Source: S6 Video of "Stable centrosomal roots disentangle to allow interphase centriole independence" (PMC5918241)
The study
The author uses genome editing, live imaging and cell fusion in cultured human cells to study the fibres made of the protein rootletin (called roots) at the centrosome, and how they relate to the position of the two centrioles of an interphase cell.

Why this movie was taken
It is part of the live imaging of roots at endogenous levels in interphase. The cells are Cal51 (human breast cancer line), with no drug treatment mentioned for this movie. Rootletin is tagged at its own gene with meGFP (green; roots). NEDD1-mRuby3, stably co-expressed, marks the pericentriolar material around the centrioles (red). Centrioles themselves and DNA are not labelled. There is a single panel with both colours merged. Each frame is a maximum-intensity projection of a 3D confocal airyscan stack, one frame every 10 min, 73 frames (about 12 h). No clock or scale bar is visible in the frames supplied.

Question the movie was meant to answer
How are the roots arranged relative to the pericentriolar material and to each other, and does this arrangement change over time in a living cell?

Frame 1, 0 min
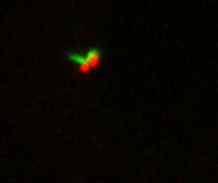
An interphase human cell keeps its two centrioles, each wrapped in pericentriolar material (PCM) that nucleates microtubules, paired as one centrosome. From other work, rootletin is a long coiled-coil protein that assembles into fibres, or roots, anchored at the proximal ends of centrioles through C-Nap1. Roots from the two centrioles are thought to entangle and hold the pair together against microtubule motors and cytoskeletal forces, until Nek2 kinase dismantles the linker before mitosis. Because meGFP sits on rootletin's own gene, the roots should form at near-normal abundance, and the movie can ask whether this linkage is a fixed strut or keeps rearranging.

At the start the centrosome is cohesive: two compact NEDD1 foci, presumably one per centriole, lie almost touching. Rootletin forms two arms in a V. One projects into the cytoplasm from beside one focus, well beyond its PCM, with its far end apparently free; the other runs along the flank of the second focus. The arms converge at the gap between the foci, where a linker would be expected to act. Whether they truly bind there is unproven, since the projection collapses depth and could superimpose separate fibres. Two close foci and prominent roots fit interphase before linker disassembly.

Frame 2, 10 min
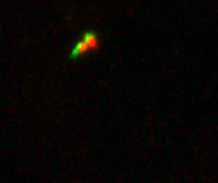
The centrosome keeps its two centrioles paired while one root swings around its own centriole, so the linkage looks flexible rather than a rigid strut. The NEDD1 foci stay almost touching, at nearly the same spacing and axis, and move together through the field, though cell or stage drift could account for the shared movement. The projecting root turns by roughly 70 degrees: it now runs along the flank of the smaller focus and points away from its partner. Its length is similar, so pivoting of an existing fibre is more likely than disassembly and regrowth. Probably the centriole itself turns, carrying its anchored root, as microtubule forces act on it; a tilt of the whole pair in depth could look similar.

The other root still hugs the larger focus. The two roots now lie more nearly end to end, and rootletin between them dips to about 60% of root brightness, against nearly 80% at the start. The contact may have loosened, but much of the remaining signal could be blur from two neighbouring root ends, so neither a link nor its absence is shown.

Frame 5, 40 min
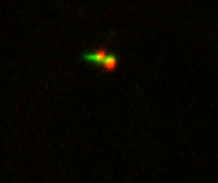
The centrosome turns as a unit while its two centrioles stay together, as expected of a linker that resists separation but permits rotation. From 10 to 20 min the NEDD1 pair starts to tilt. By 30 min the two foci overlap, and at 40 min they are distinct again, with their axis turned by about 70 degrees in total. They probably passed over one another in depth, since a merger and re-splitting of the PCM is less likely. The long root swings in the same sense and keeps roughly its length, so it behaves as a stable fibre carried by its centriole. It ends on the opposite flank of the smaller focus, suggesting some roll too, although the overlap makes the identity of each focus less certain.

At 30 min a shorter, fainter second root diverges from the long one, perhaps the partner's root seen side-on. At 40 min rootletin dips between the roots to about 60% of root brightness, as it did at 10 min, so the turn has neither clearly strengthened nor broken any contact between them. Microtubule forces could drive the turning, but microtubules are unlabelled.

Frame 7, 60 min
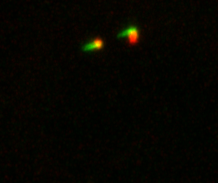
The two centrioles lose their close pairing, while each keeps its own root. At 50 min the NEDD1 foci are still side by side, and the larger focus's root reaches across the gap to the base of its partner's root, forming an almost continuous rootletin chain. By 60 min the foci are about three and a half times farther apart, so most of the separation took place within one 10 min interval. Both roots remain prominent and point the same way: one away from the other centriole, the other toward it but ending well short, with no rootletin detectable between.

This looks more like roots slipping apart or a weak contact breaking than the wholesale root dissolution expected before mitosis. In other cultured cells, separated interphase centrosomes likewise keep their rootletin, which simply fails to connect them (PMC4441491). A pull from microtubules or actomyosin probably overcame the contact, though neither is labelled, and a thin tether below detection remains possible. My 40 min reading of a linker that resists separation needs limiting: cohesion here can fail while the roots persist.

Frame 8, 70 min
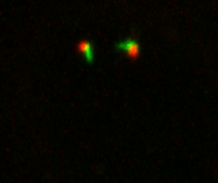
The two centrioles keep moving apart and now turn independently, as expected if no stiff connection joins them. The gap between the NEDD1 foci widens by roughly 40%, a smaller step than in the previous interval. The root that pointed away from its partner swings by about 80 to 90 degrees to lie crosswise to the line between the centrioles, while its partner's root still points across the gap. The swinging root keeps its length and stays attached at its base, now on the partner-facing side of its focus. Probably the whole centriole has turned and carried its root along, though a tilt in depth could contribute.

The other root looks broader and less even, perhaps from splaying of its fibres or a change in viewing angle. Neither root has clearly lost rootletin, and neither NEDD1 focus has obviously enlarged as PCM does before mitosis. This favours an interphase loss of contact over programmed linker disassembly, with microtubule or actomyosin forces the likely, but unseen, drivers.

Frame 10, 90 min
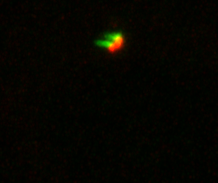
The centrioles re-pair, so the loss of cohesion was reversible, and the roots come back into apparent contact. Between 70 and 80 min the spacing of the NEDD1 foci falls to roughly a third. The smaller focus's root swings back to point away from its partner, and the other root reaches toward its base, in the same arrangement as at 50 min but with a clearly deeper dip in rootletin where the two meet. By 90 min the foci touch and the roots lie side by side, pointing the same way, each still based at its own PCM.

This supports the earlier reading against mitotic linker disassembly: both roots persisted and cohesion returned within 20 min. Microtubule forces probably brought the centrioles together, and root contact may then help hold them. In human cells without a working linker, intact microtubules keep the centrosomes near each other, whereas inhibiting dynein or depolymerising actin did not separate them (PMC4441491); the crosslinking kinesin KIFC3 is a candidate for such a pull (PMC9597181). A thin, undetected tether could instead have guided the return. The projection cannot prove that the roots bind, but their switch from end-to-base to side-by-side suggests that contact, if real, is rearrangeable.

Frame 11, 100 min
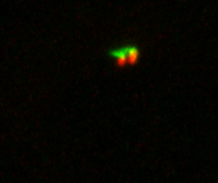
The centrosome stays cohesive while its roots shift from lying side by side back into an end-to-base chain, so their apparent contact is again rearranged without being lost. The larger focus's root now arches across the gap and meets the smaller focus's root near its base, while the smaller focus's root still projects away from the pair. The NEDD1 foci, nearly fused at 90 min, are distinct again; their centres are about a third farther apart, still close, and their axis has turned by roughly 20 degrees. Modest rotation or tilt of the pair could explain much of this, and part of the resolved gap.

Rootletin also showed this chain at 50 min and, with a deeper dip, at 80 min, so it may be a favoured way for the two roots to engage, probably by one root lying along the other. The chain preceded separation at 50 min and closer pairing at 80 min, so it does not by itself reveal how strong the link is. Both roots remain prominent, with no sign of disassembly.

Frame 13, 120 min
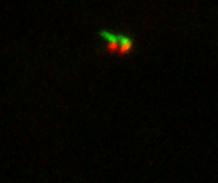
The centrosome goes through a second, briefer cycle of separation and re-pairing, so loss of cohesion here is a recurring, reversible state. At 110 min the NEDD1 foci are roughly twice as far apart as at 100 min, with no rootletin detectable between them. By 120 min they are back at nearly their earlier spacing, and any separation in depth is hidden by the projection.

While apart, the smaller focus's root appears as a compact, bright spot over its PCM, and the partner's root forms a short cap. By 120 min the smaller focus's root is a long rod again, pointing away from the pair, and the other root reaches toward its base, with rootletin dipping to about 60% of root brightness between them. The compact spot holds about 90% of the rootletin signal of the rod that follows, so the root most likely tilted toward the viewing axis as its centriole turned, rather than dissolving and regrowing. Unseen microtubule or actomyosin forces probably drove both phases. The chain has now preceded separation twice, so this contact, if real, appears easily broken and remade.

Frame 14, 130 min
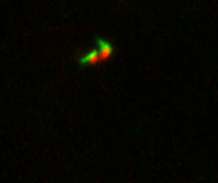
The two centrioles stay paired while their roots swing apart, so close spacing does not depend on the visible end-to-base chain. The NEDD1 foci keep almost the same separation and their axis turns by about 25 degrees. The smaller focus's root swings roughly 60 degrees in the same sense to lie along the flank of its PCM, whereas the larger focus's root turns about 20 degrees the opposite way and now ends free in the cytoplasm. Nearly parallel at 120 min, the roots now splay into a wide V, with a clear dip in rootletin where the chain had joined.

These opposite swings cannot be explained by in-plane rotation of the whole pair. Probably each centriole pivots with its own root under cytoskeletal forces, though tilt in depth could exaggerate the angles. The chain opened here without separation, unlike at 60 and 110 min, so a thin tether near the root bases, or inward microtubule forces, may be holding the pair together.

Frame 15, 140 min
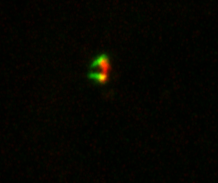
The centrosome turns as a pair while its centrioles again rotate relative to each other, bringing their roots to the same side. The NEDD1 foci keep almost the same spacing while their axis swings by roughly 55 degrees. The larger focus's root turns about 75 degrees in that sense, whereas the smaller focus's root turns roughly 40 degrees the opposite way, if the foci keep their identities. The roots now converge from opposite ends of the pair, with a gap between their free tips and no clear end-to-base chain.

The larger root is based on the side of its PCM facing away from its partner, which weakens my 130 min suggestion of a tether near the root bases. Pairing may depend on inward microtubule forces or on faint fibres between the tips, neither visible here. The larger focus's NEDD1 is drawn out toward its partner, perhaps by tilt, motion during the stack or reshaping PCM. Both roots persist, so this remains rearrangement rather than disassembly.

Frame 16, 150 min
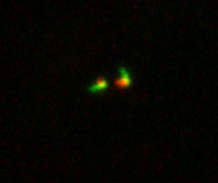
The two centrioles separate for a third time, each carrying its own root, so their close pairing at 130 and 140 min was only temporary. The spacing of the NEDD1 foci nearly doubles and their axis swings by about 90 degrees. No rootletin is detectable in the gap, and neither root now points toward the other centriole. If the foci keep their identities, the larger focus and its root turn together by roughly 90 to 100 degrees, while the smaller focus's root turns only slightly, in the opposite sense.

The larger focus is still drawn out toward its partner with its root based at the far end. This makes motion during the stack a less likely cause of that shape than I allowed at 140 min.

Unlike the earlier separations, this one follows two frames without an end-to-base chain. Losing the visible contact may therefore permit separation without triggering it, with unseen cytoskeletal forces probably setting when it occurs. Both roots remain prominent, arguing against disassembly.

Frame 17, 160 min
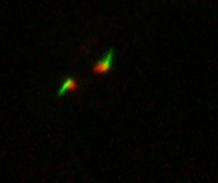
The centrioles keep moving apart, and their roots now point outward in nearly opposite directions, leaving no visible rootletin link to restrain them. The spacing of the NEDD1 foci grows by about 60%, and the pair's axis turns by about 30 degrees. Both centrioles also move across the field, where cell or stage drift could contribute.

The smaller focus's root turns with the axis, while its PCM changes to the root's opposite flank, suggesting that this centriole also rolled about its root. The larger focus's root swings roughly 40 degrees the other way, although its elongated PCM changes orientation much less. That root may therefore pivot or bend at its base, not always turning rigidly with the centriole as I proposed earlier; tilt in depth is an alternative.

Both roots look narrower and sharper, probably from less motion or a different viewing angle, and remain long, so separation still needs no root dissolution. Unseen microtubule or actomyosin forces are probably pulling the unlinked centrioles apart.

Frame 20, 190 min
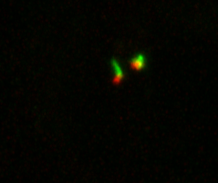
The centrioles re-pair briefly and separate again, showing that they can come close without a lasting link. By 170 min the NEDD1 foci touch, after the smaller focus crosses most of the gap and its root swings by roughly 65 degrees. The roots splay in a V whose bases converge at the paired PCM; rootletin there falls to about 40% of root brightness, so a contact between the bases is possible but no end-to-base chain forms. Probably microtubule forces bring the centrioles together. By 180 min their spacing has grown nearly threefold, with the roots now nearly parallel, and it is almost unchanged at 190 min, with no visible rootletin between them. Pairing without extensive root overlap may be especially short-lived, but one episode cannot establish that.

The larger focus's root keeps nearly the same direction until 180 min, then becomes a compact, bright knob over its PCM. The knob contains as much rootletin signal as the longer root did, so the root has probably tilted toward the viewing axis, as the smaller focus's root seemed to do at 110 min, or become more compact without losing protein. The smaller focus's root remains long.

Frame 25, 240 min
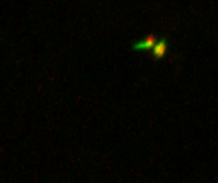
The centrioles re-pair for a fourth time and stay paired longer, so the short pairing at 170 min was not typical of this state. The NEDD1 spacing falls to about half by 210 min, mostly in the first 10 min, then stays nearly constant through 240 min. As the gap closes, the smaller focus's root swings by about 70 degrees to point away from its partner, bringing its base beside the partner's rootletin. A narrow dip still separates them, so root contact could help hold the pair only if it is faint or hidden in depth; inward microtubule forces are the alternative.

Pairing still permits rotation. Between 220 and 230 min the smaller focus's PCM moves to its root's opposite flank, probably as that centriole rolls about the root, which also contributes to the turn of the pair's axis. The larger focus's root remains compact over its PCM, with a short projecting spike. Its total rootletin signal falls by no more than about 15% from 190 min, so this is tilt toward the viewing axis or compaction of the fibre rather than major loss of rootletin; its persistence makes compaction harder to exclude.

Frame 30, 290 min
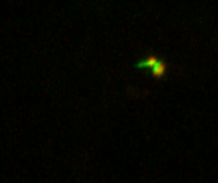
The centrosome settles into its longest paired phase so far, now about 80 min since 210 min. The NEDD1 spacing only fluctuates modestly, and the smaller focus's root keeps nearly the same length and direction, pointing away from the pair. The two centrioles also shift together across the field, although drift could contribute.

The main change is at the larger focus. Its rootletin, previously overlying the PCM, opens at 250 to 280 min into a cup of two limbs around a dimmer centre; the brighter limb runs along the partner-facing flank, beside the base of the other root. Probably this centriole has rolled, bringing part of its root into the gap; the two limbs suggest that its rootletin is splayed rather than a single tight rod. The dip between the roots nearly disappears at 270 min and is shallow at 290 min, but is deep at 280 min, so it does not show a lasting bond.

Steadier pairing with rootletin filling the gap fits root engagement damping the motion, but weaker or balanced cytoskeletal forces could do the same. The reappearing limbs argue against my 240 min suggestion of lasting compaction, although some shortening remains possible.

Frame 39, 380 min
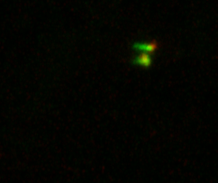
The centrosome extends its longest paired phase to about 170 min while the two centrioles pivot around each other like a hinge, so stable pairing does not require a fixed geometry. Despite small fluctuations, the NEDD1 foci are only about a quarter farther apart than at 290 min. Their axis turns by roughly 70 degrees, about half of this after 360 min, yet the smaller focus's root keeps nearly the same length and stays within about 30 degrees of its direction. Rotation of the whole pair cannot explain that; the larger focus's centriole probably swings around the base of its partner's root.

Rootletin bridges the centrioles best at 300 to 320 and 340 min, with the larger focus's rootletin reaching toward that base, but the bridge thins at 350 min and partly recovers at 360 min. By 380 min the larger focus's root emerges as a short, tapering arm roughly parallel to the other, and rootletin between them is down to about 40% of root brightness. Rolling of the larger focus's centriole would explain this and further favours a changed viewing angle over lasting compaction.

A flexible contact near the root bases fits the hinge-like motion, but balanced microtubule forces could also maintain the spacing. The weakened bridge may precede separation or merely another rearrangement.

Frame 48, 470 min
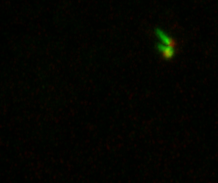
The long paired phase ends at 390 min, when the centrioles part to about one and a half times their 380 min spacing; they come back together, part once more at 440 min and then pair more tightly, so this phase has flexible, reversible cohesion rather than a steady bond. At 390 min little rootletin lies between the roots, and spacing is almost back by 400 min. The smaller focus's root now does most of the pivoting: it swings roughly 90 degrees by 420 min, about 40 of them as the gap opens, then about halfway back by 470 min, while its partner's root turns much less until 420 min. Either centriole can therefore pivot.

At 440 min the NEDD1 spacing is again about half as large again as at 420 min, with a clear rootletin gap, so my 380 min idea of a flexible contact cannot mean a continuous thick bridge. By 460 min the spacing has nearly halved and the roots meet near their bases; by 470 min they lie almost parallel. Root engagement may help hold the pair after inward microtubule forces, unseen here, close the gap.

The smaller focus's PCM switches flanks of its root by 420 min and back by 470 min, suggesting the centriole rolls. Its root looks shorter at 460 min without losing appreciable rootletin and is long again 10 min later, favouring tilt over disassembly.

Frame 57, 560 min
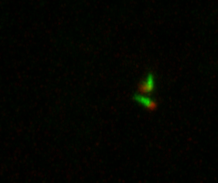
The centrioles orbit each other and then loosen, so the tight, side-by-side pairing at 470 min did not last. By 500 min they have nearly exchanged positions: the NEDD1 axis turns by roughly 160 degrees, with spacing about half as large again at 480 min, then close again. The smaller focus's root swings about 50 degrees the opposite way by 490 min, to lie beside its partner's root, and is back near its earlier direction by 500 min, so the pair did not turn as a rigid body.

The larger focus's rootletin, compact at 480 min, is a longer arm by 500 min with about the same total signal, further favouring tilt over lasting shortening. By 520 min the roots splay widely although the foci remain close. Spacing then grows by half at 530 min, shrinks almost back by 540 to 550 min and widens again by 560 min, so the pair is now loose and fluctuating. Meanwhile the smaller focus's root swings back until, at 550 min, its free end lies beside the partner's PCM, with no clear contact between roots.

Probably each centriole pivots under unseen cytoskeletal forces, with little restraint from the roots. Both roots remain prominent, so disassembly is unlikely.

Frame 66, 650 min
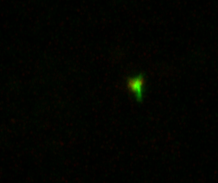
The centrioles stay loosely spaced for about another hour, part widely and then re-pair tightly, so even marked loosening is reversible. Their NEDD1 foci come closer at 580 min, but the gap reopens by 590 min and is widest at 610 min, about 2.6 times the 580 min spacing and almost as wide as at 160 min. The larger focus's root turns only slowly, by about 20 degrees through 620 min, while its partner's root rocks back and forth; at 610 min that root points into the gap toward the other centriole but ends short of it.

At 620 min the gap has almost halved, and the smaller focus's root looks hooked, its free end beside the base of its partner's root. It may be bending on contact, or tilting in depth. At 630 min the root has swung round so that the two roots meet near their bases and point in opposite directions. By 640 min the spacing is half that at 620 min, and at 650 min the PCMs flank a bright rootletin junction with one long and one short arm. Individual roots can no longer be assigned confidently.

Root contact and tight pairing thus arise together within about 20 min; contact may help capture centrioles drawn in by unseen microtubule forces, but which comes first is not resolved. Overlap at different depths remains possible, and two similar frames cannot establish a lasting bond.

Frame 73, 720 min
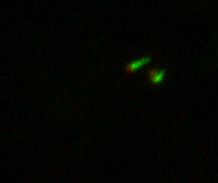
The roots engage along their lengths until about 680 min, then come apart, and the centrioles separate, so even extensive root contact here is not a permanent bond. By 670 min the two roots can be told apart again, lying side by side and probably pointing in opposite directions, with the PCMs on their outer sides; the NEDD1 foci are over twice as far apart as at 650 min although the roots still touch. Overlapping roots may thus hold centrioles together across a gap that they partly span. At 680 min they merge into one thick rod, although overlap in depth could exaggerate the contact.

By 690 min the roots have disengaged, the long root having swung by about 60 degrees, while NEDD1 spacing rises by only a third; at 700 min it is unchanged and the root tips lie closest. Spacing then grows about 2.2-fold by 710 min and falls to roughly 60% of that by 720 min. This order suggests that disengagement permits separation, with unseen cytoskeletal forces supplying movement. The long root swings by about 80 degrees in the last interval, while its partner's short root barely turns.

Both roots remain prominent after 12 h, without clear mitotic PCM enlargement, supporting dynamic, reversible interphase cohesion between lasting roots rather than a fixed strut or programmed disassembly.

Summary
Each interphase centriole carries a lasting rootletin root anchored beside its PCM. From other work, contact between roots helps pair the centrioles, alongside microtubule-dependent pulling (PMC9597181) and direct contact between C-Nap1 assemblies at the centriole ends (PMC9595518). Here cohesion came and went without visible root disassembly. The NEDD1 foci began nearly touching, separated at 60–70 min and re-paired by 80–90 min. They parted briefly at 110 min and more widely at 150–160 min, met at 170 min and separated again by 180 min. The longest paired phase ran from about 210 to 380 min, while the centrioles pivoted around each other. They parted briefly at 390 and 440 min, paired tightly by 460–470 min, were loose and fluctuating from 530 min, parted widely at 610 min, then paired tightly at 640–660 min. Roots lay side by side at 670–680 min, came apart by 690 min, and the foci separated widely by 710 min. Throughout, roots swung and probably rolled with their centrioles. Microtubule or actomyosin forces probably drove these movements, with transient root contact adding resistance, but neither force nor binding was observed.

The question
Partly answered. Typically, one root extends from each NEDD1 focus, its base beside or overlapping the PCM and its far end in the cytoplasm (0, 150 and 720 min). The roots have no fixed mutual arrangement: they form a V (0 min), lie side by side (90 and 680 min), form end-to-base chains (50 and 100 min) or stand apart (150–160 and 720 min). These arrangements clearly change, often within one 10 min interval, and reverse. Whether roots truly bind, or contact causes cohesion, remains unclear: projection hides depth, faster events are missed, and close pairing also occurred with little rootletin between the roots (140 and 500–520 min). Splitting and rejoining is not peculiar to tagged rootletin, since centrin-marked centrioles in another Cal51 cell of this study also part and rejoin. Nor is it universal: in a companion cell with a stably cohered centrosome, the roots stayed one overlapping cluster for over 8 h. The detailed sequence here is from one cell.

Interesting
1. The smaller focus's root kept its direction to within about 30 degrees while the pair's axis turned by about 70 degrees (290–380 min). It may be held for a time by something outside the centrosome, such as the nuclear envelope or cytoskeleton, although it swung freely afterwards. Confidence is moderate for the behaviour, low for the cause. Label the nucleus, microtubules and actin, then perturb each.

2. The roots differed: the smaller focus's usually looked long, while its partner's often looked short, compact or two-limbed (190–290 min). The shorter root usually contained as much rootletin signal as the longer one or slightly more, so it was not simply a smaller root; it was probably tilted, splayed or more compact. This could still reflect mother–daughter centriole differences. Confidence is high for the similar amounts, low for the cause. Measure root shape in three dimensions with a mother-centriole marker such as CEP164.

3. NEDD1 signal fell smoothly to about 30% by the end, while rootletin kept over 80%. mRuby3 bleaching is the likeliest cause, since NEDD1 dims at a similar rate in the companion cell with a stable centrosome; PCM loss would instead suggest weaker microtubule nucleation and altered forces. Confidence in the dimming is high, in PCM loss low. Image control cells only at the start and end, and check endogenous NEDD1 and γ-tubulin.

